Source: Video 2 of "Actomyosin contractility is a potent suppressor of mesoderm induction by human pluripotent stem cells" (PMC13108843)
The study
The authors raise or lower actomyosin contractility in human pluripotent stem cells with drugs and genetic tools, and ask how this bears on mesoderm differentiation driven by WNT/β-catenin signalling. In epithelial cells, β-catenin is mostly bound to E-cadherin at adherens junctions; another pool is cytoplasmic and can enter the nucleus.

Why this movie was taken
It is a live-imaging test in undifferentiated cells, kept in the maintenance medium mTeSR1 without the differentiation drug CHIR. Human iPSCs (GM25256 line) carry a knock-in mEGFP tag on endogenous β-catenin. Three panels, labelled in the frames: left, vehicle (water); middle, 4 μg/ml CN03, a RhoA activator; right, 10 μM Y-27632, a ROCK inhibitor. Colour is not a second marker: the Red Fire lookup table shows mEGFP-β-catenin pixel intensity, from dark blue/purple (low) through red to yellow/white (high). Overnight confocal imaging; 42 frames, printed clock (h:mm:ss) from 0:00:00 to 14:03:03, so about 20 min apart. Scale bar 20 µm.

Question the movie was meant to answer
Do the amount and location of β-catenin in undifferentiated cells change over time when contractility is raised or lowered, and if so how?

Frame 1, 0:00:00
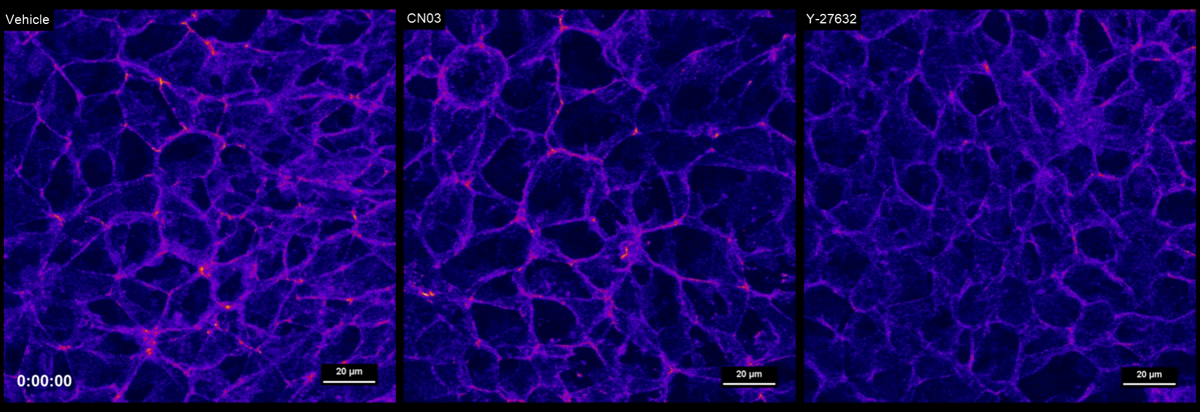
These human iPSCs form an epithelial sheet held together by adherens junctions, where E-cadherin binds β-catenin and, through α-catenin, the contractile actomyosin cortex. RhoA activates ROCK, which raises myosin II activity, so CN03 should increase pull on the junctions and Y-27632 should relax it. β-catenin not held by cadherin is normally phosphorylated by the GSK3-containing destruction complex and degraded; CHIR would block that, but it is absent here. The experiment therefore asks whether contractility alone changes how much β-catenin the junctions hold, or releases it toward the cytoplasm and nucleus.

At the start, all three sheets keep most of their mEGFP-β-catenin at cell–cell contacts. The signal outlines each cell while the interiors, including the regions where nuclei should lie, stay near background, as expected for undifferentiated cells with little free β-catenin. In the vehicle and CN03 cells it concentrates at some vertices and short junction segments, probably where junctions are dense or under tension. Broad, fibrous-looking bands probably are contacts that slope through the optical section. The Y-27632 junctions are already dimmer, with fewer bright vertices. That could be early ROCK inhibition or a difference between fields, since the time of drug addition is not given, so each panel is best judged against its own start.

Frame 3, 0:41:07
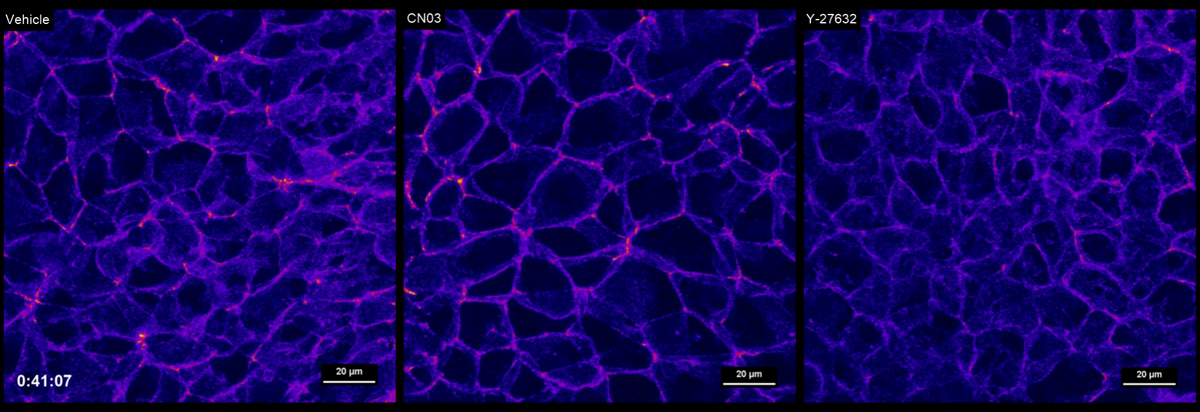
The CN03 sheet appears to be the first to respond: within about 40 minutes its β-catenin resolves into cleaner, more continuous junctional outlines around darker cell interiors. The fibrous haze across many cells thins out. Near the centre, a short β-catenin-rich contact persists and extends along its junction, while other bright segments appear toward the edges of the field. RhoA activation through ROCK and myosin II probably tightens the cortex, straightening contacts and stabilising or clustering cadherin–catenin complexes. This is too fast to require new β-catenin synthesis. A small focal shift toward a cleaner junctional plane could give part of the same effect, so total β-catenin need not have risen.

Vehicle cells rearrange their contacts but keep a similar mix of bright vertices and hazy regions. Y-27632 junctions stay thin and dim with few bright segments, as expected under low tension, but have not clearly declined from their own start. No panel shows nuclear accumulation, so any early effect is at the junctions.

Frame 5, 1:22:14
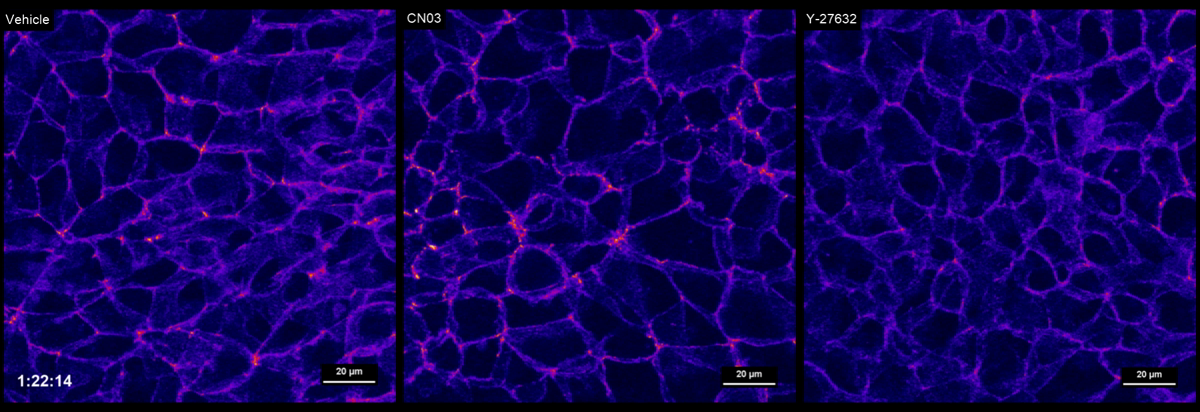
The CN03 sheet now gathers β-catenin into compact clusters rather than strengthening its junctions evenly. The bright central contact collapses by 1:01:40 into a star-shaped node, which persists, while a second vertex to its left becomes densely studded and many nearby junctions turn beaded. RhoA-driven myosin pull is probably shortening contacts and bunching cadherin–catenin complexes where several cells meet. The beads could also include endocytosed or folded membrane, which this marker cannot separate.

Between these nodes, a large rounded cell is replaced by two smaller outlines, probably its daughters, and a neighbour below becomes rounder. Some local remodelling may therefore reflect division rather than the drug.

Vehicle nodes vary in lifetime: one flares at 1:01:40, then disperses, whereas another, near the lower edge, has stayed bright from the start until 1:01:40. Node lifetime alone therefore does not set CN03 apart; beading along the contacts does. Vehicle haze also thins in places, so the earlier clearing under CN03 may not be drug-specific. Y-27632 junctions become somewhat clearer and rounder but stay dim and nearly node-free, consistent with low tension. Nuclear regions remain dark throughout, giving no sign of nuclear accumulation.

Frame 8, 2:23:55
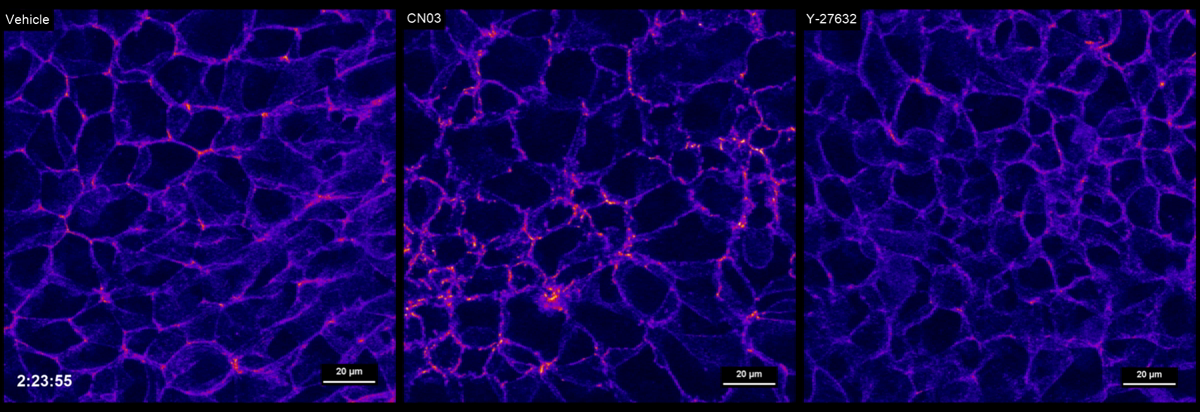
The CN03 sheet is reorganising its junctional β-catenin from scattered nodes into beads along many contacts. Puncta now stud the small cells at the left and the contacts toward the upper right, while the nuclear regions stay dark; bright beads have roughly quadrupled since the start, with little change in vehicle. The previously rounded cell loses its wide outline between 1:42:48 and 2:03:22, leaving a smaller one, so it has divided or contracted sharply. At its lower border a β-catenin-rich contact brightens by 1:42:48, condenses into an intense node by 2:03:22, then loosens into a knot of puncta with a hazy surround. The older central node meanwhile disperses into beads, so it is long-lived rather than permanent.

This repeats the earlier contact-to-node sequence, probably through local myosin contraction followed by relaxation or neighbour rearrangement, though here a division could also have contributed. Several CN03 contacts become kinked rather than straighter, which weakens the earlier idea of uniform tightening. Uneven pulling, membrane folding or endocytosis could all produce the beads.

Vehicle cells still form brief bright vertices, but their junctions stay mostly smooth. Y-27632 cells gain only a few transient bright spots, so widespread beading is so far particular to CN03.

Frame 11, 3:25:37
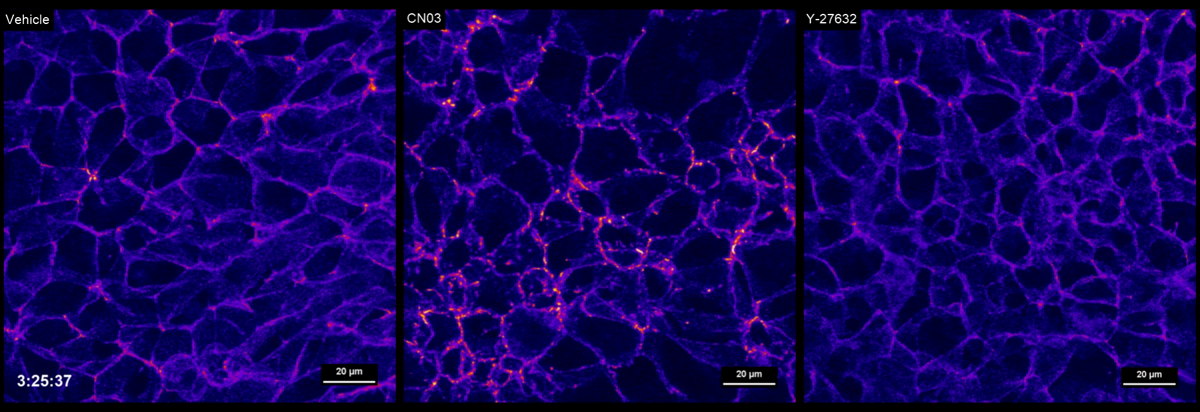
The CN03 sheet is becoming mechanically uneven: groups of small cells carry dense, beaded β-catenin at their contacts, while some neighbours broaden. At the upper right, the lower border of one very large cell moves steadily toward the small cells beneath it. Strongly contracting cells probably shrink their sectioned area and crowd their cadherin–catenin complexes while stretching weaker neighbours, though a tilted or shifting sheet could also alter these outlines.

The intense CN03 node below the centre persists at 2:44:29, loosens by 3:05:03, and opens into a beaded contact beside a small rounded cell by 3:25:37. Clustered β-catenin therefore appears to be redistributed along junctions, although local loss or turnover cannot be excluded.

Vehicle cells form a star-shaped node by 3:05:03 that is still present 20 minutes later, so node formation is not drug-specific; CN03's distinction remains widespread beading. A large rounded vehicle cell at the lower edge is replaced by two small outlines by 3:25:37, very probably a division, so its sheet is still proliferating. Y-27632 junctions stay smooth, with a few bright vertices. Vehicle contacts have dimmed about a tenth from their start while Y-27632 contacts have held steady, so the two now differ less in ordinary junctions than in bright clusters. Nuclear accumulation is not evident in any panel.

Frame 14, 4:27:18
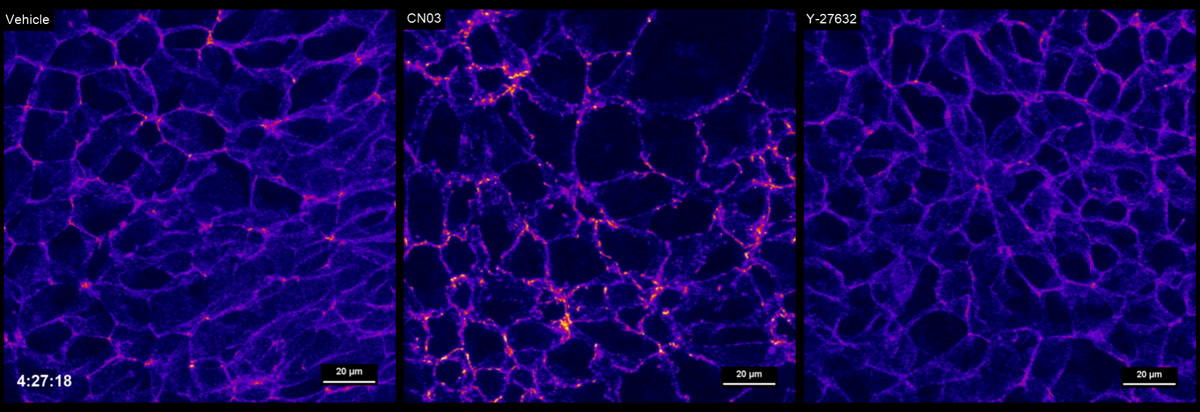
The CN03 sheet keeps cycling β-catenin between beaded contacts and compact nodes. The contact below the centre that had opened into beads stays beaded at 3:46:11, then condenses again into an intense node by 4:06:44 and holds it at 4:27:18. Another cluster intensifies among the small cells at the upper left. Repeated gathering at the same site fits pulsed or uneven myosin pull on existing cadherin–catenin complexes, though endocytosis or membrane folding remains possible. Meanwhile the very large upper-right cell has spread to more than 50 µm across, with thin, sparsely beaded borders, so the contrast between tight and stretched cells is growing. Toward the right, a bright, curved contact shrinks as puncta accumulate beside it, and a small neighbour's closed outline becomes incomplete, so local remodelling may include loss or tilting of contacts.

Vehicle's star-shaped node is gone by 3:46:11, while a new one at the upper edge lasts through 4:27:18; its nodes turn over without widespread beading. Y-27632 contacts stay smooth, but by 4:27:18 long contacts converge on a central rosette-like point. This may reflect residual contractility, intercalation or cell extrusion. Nuclear regions remain dark in all three sheets.

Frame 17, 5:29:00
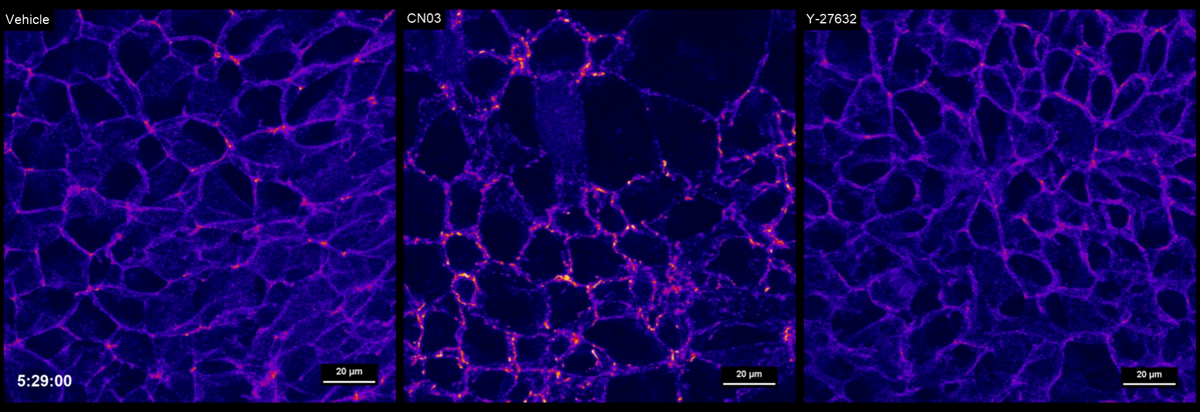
A CN03 cell just below the upper-left cluster now carries diffuse β-catenin across its interior, the first clear departure from a purely junctional pattern. The signal is faint at 4:47:52 and stronger at 5:08:26. By 5:29:00 it fills the cell without a dark nuclear region, while the cell narrows and its right-hand contact fades. A second cell at the upper-left edge also becomes hazy. Released junctional β-catenin could be entering the cytoplasm and perhaps the nucleus, but mitotic mixing, cell damage or a membrane sheet entering the optical section could look similar. Two cells do not yet establish nuclear signalling.

The intense CN03 node below the centre stretches and disperses into beaded contacts, while a loose field of puncta gathers to its right. Clusters therefore keep turning over, possibly with some endocytosis.

Vehicle junctions remain mostly smooth, with transient bright vertices. The Y-27632 rosette becomes hazy but its contacts still converge, arguing against a momentary alignment; most interiors there stay dark.

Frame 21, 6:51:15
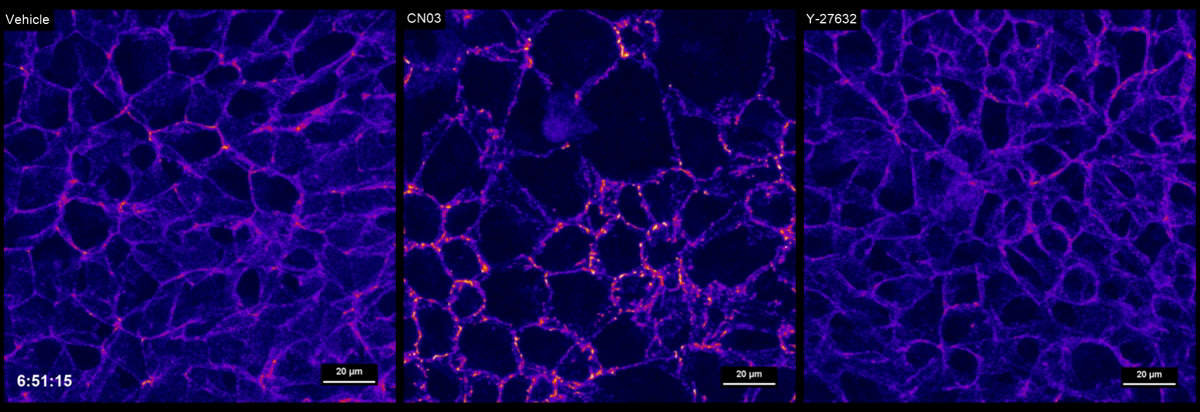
The diffuse β-catenin cell in the CN03 sheet is leaving the imaged layer. It bends and narrows at 5:49:33, thins and withdraws its lower end through 6:30:41, and by 6:51:15 is a small rounded body with a dim side projection. Large neighbours close around it, and their beaded borders lengthen toward the remnant as if sealing the space. This fits extrusion or delamination, probably driven by its own contraction and that of its neighbours; cell death is possible. Its haze brightens only modestly as the cell shrinks, so concentration of an existing diffuse pool could account for it, which weakens the earlier idea that the haze marks signalling. The rounded, brighter part could be nucleus or condensed cell body. At the upper-left edge, diffuse signal persists throughout and now occupies a patch large enough for more than one cell, still without a distinct nucleus. These cells keep the haze as they lose their crisp junctional outlines, so they are probably starting the same course.

Elsewhere, CN03 contacts stay heavily beaded, and the loose puncta field persists.

Vehicle junctions remain mostly smooth with few bright vertices, while some areas turn hazier. The Y-27632 rosette still has converging contacts at 5:49:33, then broadens into a hazy patch without bright clusters, so its convergence is loosening or tilting out of plane.

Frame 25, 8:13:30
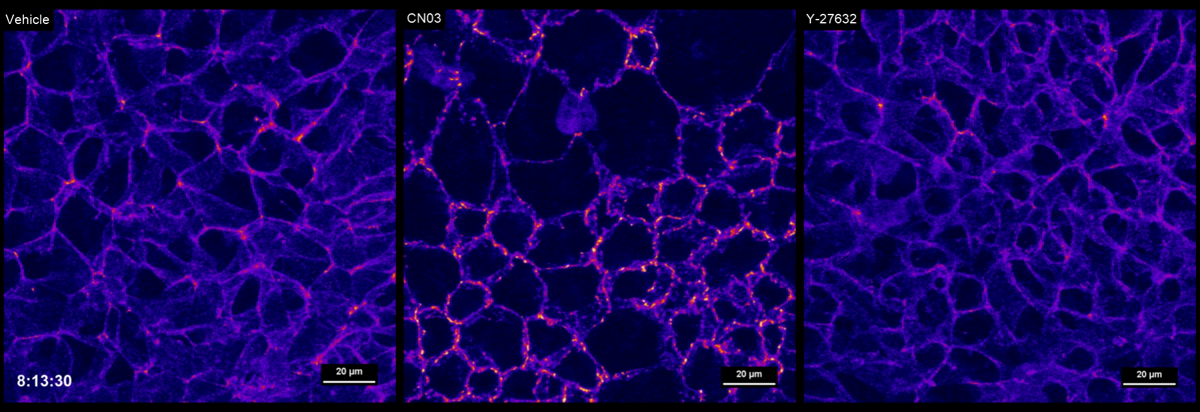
The CN03 sheet closes around its β-catenin-hazy cell, but the cell does not finish leaving. Its side projection is drawn in by 7:52:56, leaving a rounded, evenly filled body about 16 µm across, roughly nucleus- to small-cell-sized, and its haze reaches its brightest as it compacts. Beaded borders of the large neighbours converge on its upper and lower ends. From 7:32:22 the body does not shrink further, so extrusion may have stalled, or the cell may lie partly outside the imaged plane. Without a nuclear marker, its signal cannot be called nuclear. The upper-left hazy cells also condense from 7:11:48 into a compact patch crossed by bright beads, so they follow the same course.

Below, a large cell's oblique border becomes a puncta haze and shifts downward, while the cell beneath takes on a compact, beaded outline by 8:13:30. This supports unequal contraction, with some cells tightening as others spread. Part of the loose puncta field also resolves into closed contacts, so those puncta are probably largely junctional.

Vehicle gains bright vertices without widespread beading. The Y-27632 rosette patch disperses, leaving smooth junctions that are now nearly as bright as vehicle's ordinary contacts; what ROCK inhibition still lacks is bright clusters.

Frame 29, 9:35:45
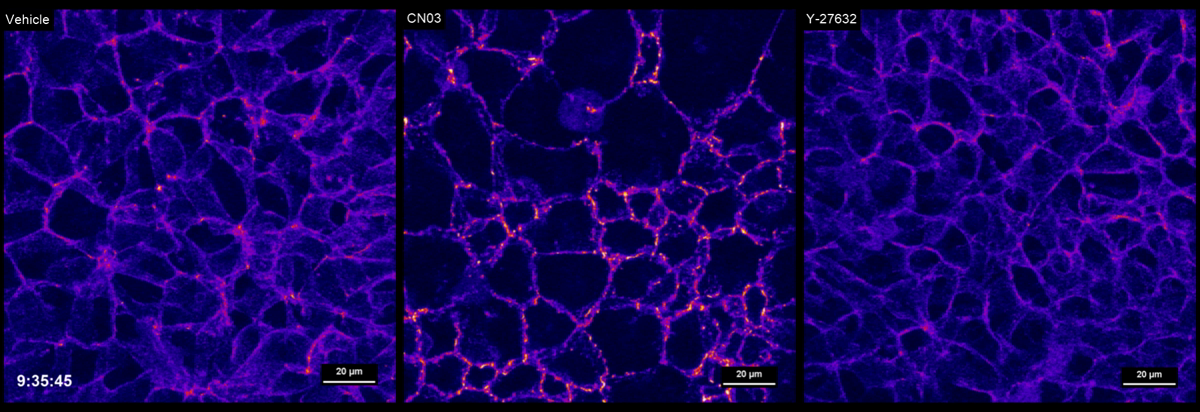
A third CN03 cell now leaves the junctional layer, and it shows the steps most clearly. This small, ring-shaped cell at the lower left, outlined by a continuous β-catenin-rich ring, tightens from about 180 µm² at 8:13:30 to 100 µm² at 8:54:37. At 8:54:37 its dark interior fills with diffuse β-catenin while the ring is still closed; by 9:15:11 the ring is gone and only a hazy patch remains between its neighbours. Constriction followed by loss of the ring fits extrusion or delamination. In other epithelia, actomyosin rings in the leaving cell and its neighbours drive this step [PMC7810754]. The order suggests that junctional β-catenin is being released as the cell contracts, perhaps in a dying cell, though this movie has no death marker.

The two earlier hazy cells look alike: each rounds up, and a bright junctional cluster comes to lie within its outline instead of at its edge. Over the cell nearer the centre, the upper cluster moves inward by 8:54:37, and a faint beaded line links it toward the lower border at 9:15:11. Neighbours are probably closing junctions across these cells while their bodies lie above or below the junctional plane, which favours advancing delamination over the stall I suggested and makes the haze poor evidence of nuclear signalling.

Elsewhere, another small CN03 cell brightens along its border at 8:34:04, then narrows while its right-hand neighbour widens.

Vehicle nodes turn over without widespread beading. Y-27632 contacts converge on one node that peaks at 8:34:04 and fades over the next hour, so low contractility permits clusters but apparently does not sustain them.

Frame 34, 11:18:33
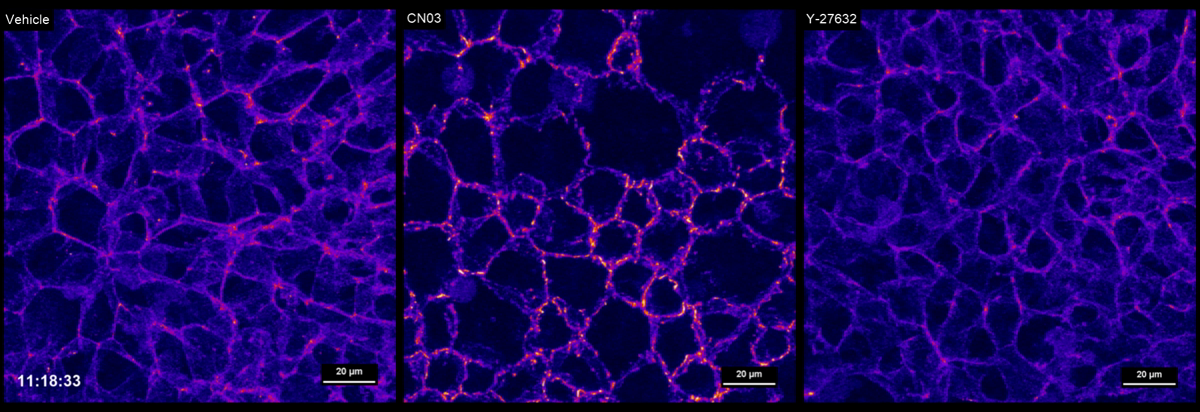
The CN03 hazy cells sit at a different depth from the surrounding junctions. When nearby contacts dim at 10:16:52, probably from a small focal shift since the Y-27632 sheet changes in the same frame, the central body stays round and distinct and the junctional cluster over it vanishes. As the contacts return, beaded borders extend across it, and it is overlain and indistinct by 11:18:33. The upper-left body is likewise crossed by a line of beads, and a straight new contact between neighbours crosses the hazy remnant of the constricted ring cell at 10:37:26. Neighbours are thus sealing over or under all three cells. None shrinks away, so they have left the junctional network but not the imaged depth. At the upper right another hazy, nucleus-sized body appears by 10:58:00 over a large cell, with no constricting outline seen there beforehand. Without a nuclear marker, none of these can be called nuclear β-catenin.

Many small CN03 cells become rounder. One, low in the cluster, acquires a β-catenin-rich ring by 10:58:00 that persists, probably reflecting circumferential contraction, although division is possible. Another contact becomes comb-like, with short bright stripes across it, suggesting buckled membrane or uneven actomyosin pull.

Vehicle nodes keep turning over and small scattered puncta become more numerous, but its contacts do not become beaded. Y-27632 junctions stay mostly smooth.

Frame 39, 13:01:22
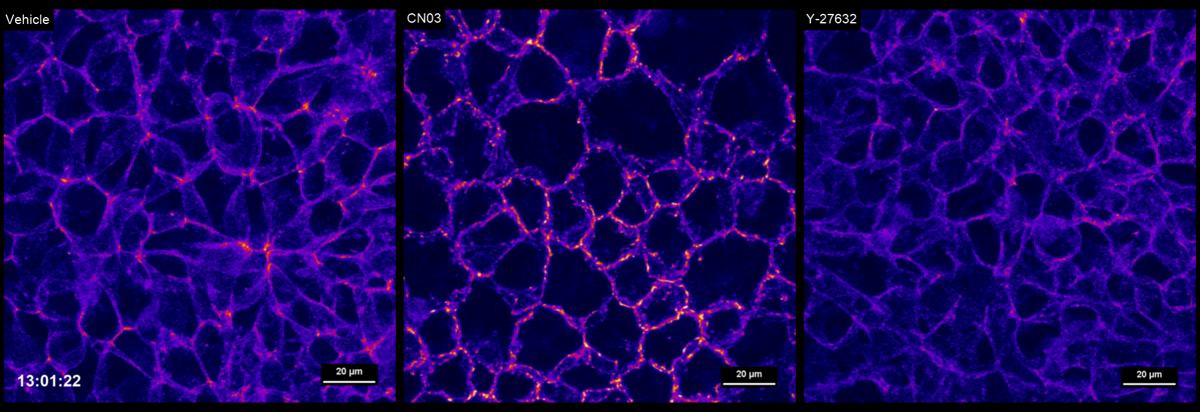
The CN03 sheet closes its junctions over the β-catenin-hazy bodies without clearing all of them. The central body fades behind newly beaded borders by 11:59:41. The upper-left one stays distinct through 12:20:15, then blurs among puncta but remains brighter than neighbouring interiors at 13:01:22. The lower-left remnant of the ring cell lies across a contact at 11:39:07, is wholly on the far side of it by 11:59:41, and reaches the edge of the field still hazy. At the upper right, the body seen at 11:18:33 is replaced 20 minutes later by a similar one roughly 30 µm away; if it is the same body, it moves far more than the junctions do. Slipping past contacts like this fits cells displaced from the junctional network and lying above or below it, perhaps some already detached. They therefore still give no support for nuclear signalling in cells that remain in the sheet.

The low, β-catenin-rich ring loosens into beads and the comb-like contact resolves into an ordinary border, so tight clustering remains reversible even as beading persists across both large and small cells.

Vehicle cells show strong contractile remodelling of their own. A long, β-catenin-rich contact breaks up into haze by 12:20:15, then paired clusters form at 12:40:49 and become a star-shaped node with contacts radiating from it, probably through local myosin pull.

Y-27632 junctions stay mostly smooth, with only brief bright spots.

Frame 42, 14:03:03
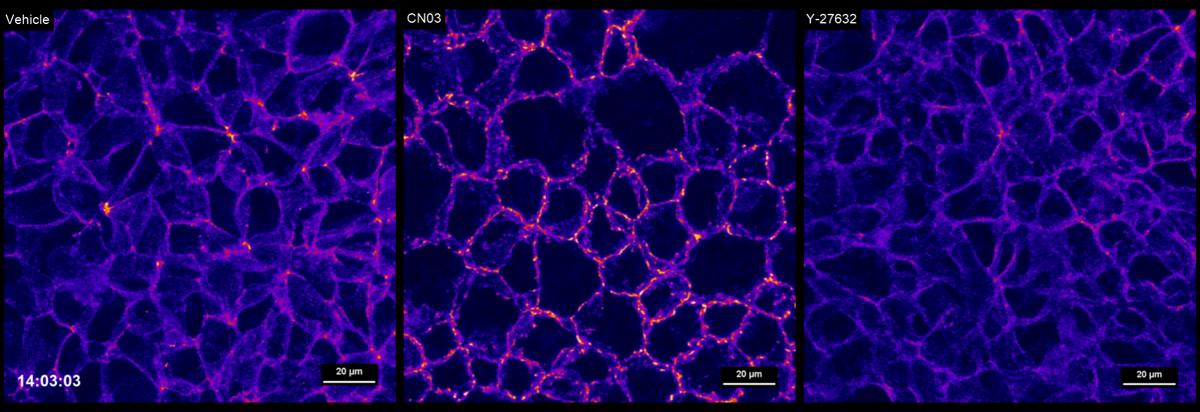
The vehicle sheet keeps remodelling through short-lived β-catenin clusters. Its paired star-shaped node weakens at 13:21:56 and has mostly dispersed by 13:42:30, while another intense node forms at the upper right. A large, open cell to the left abruptly loses its rounded outline: a cluster forms on its right-hand border by 13:42:30, then compacts into an intense node with contacts radiating from it at 14:03:03. Local myosin pull has probably gathered existing cadherin–catenin complexes as the cell constricts or exchanges neighbours, though division or tilting is possible.

The CN03 sheet retains beaded junctions around both large and small cells, and a small cell low in the cluster again has a closed, beaded outline. Three hazy bodies linger: the upper-left one is fading, while those at the lower-left and upper edges change little, so displaced cells are not fully cleared. Y-27632 junctions stay smooth, with modest brightening at a few contacts.

Over 14 hours, raised RhoA activity thus appears to sustain clustered junctional β-catenin, which vehicle cells form only transiently. Bright CN03 beads increase about eightfold, and typical CN03 interiors are darker than at the start. Mean CN03 signal stayed at or below its starting level until about 11 hours, then ended about a tenth above it, so the early beading looks more like redistribution than gain. Y-27632 junctions end slightly brighter than their own start, so relaxing contractility does not strip β-catenin from junctions here. Nuclear accumulation is not evident; total β-catenin would need separate measurement.

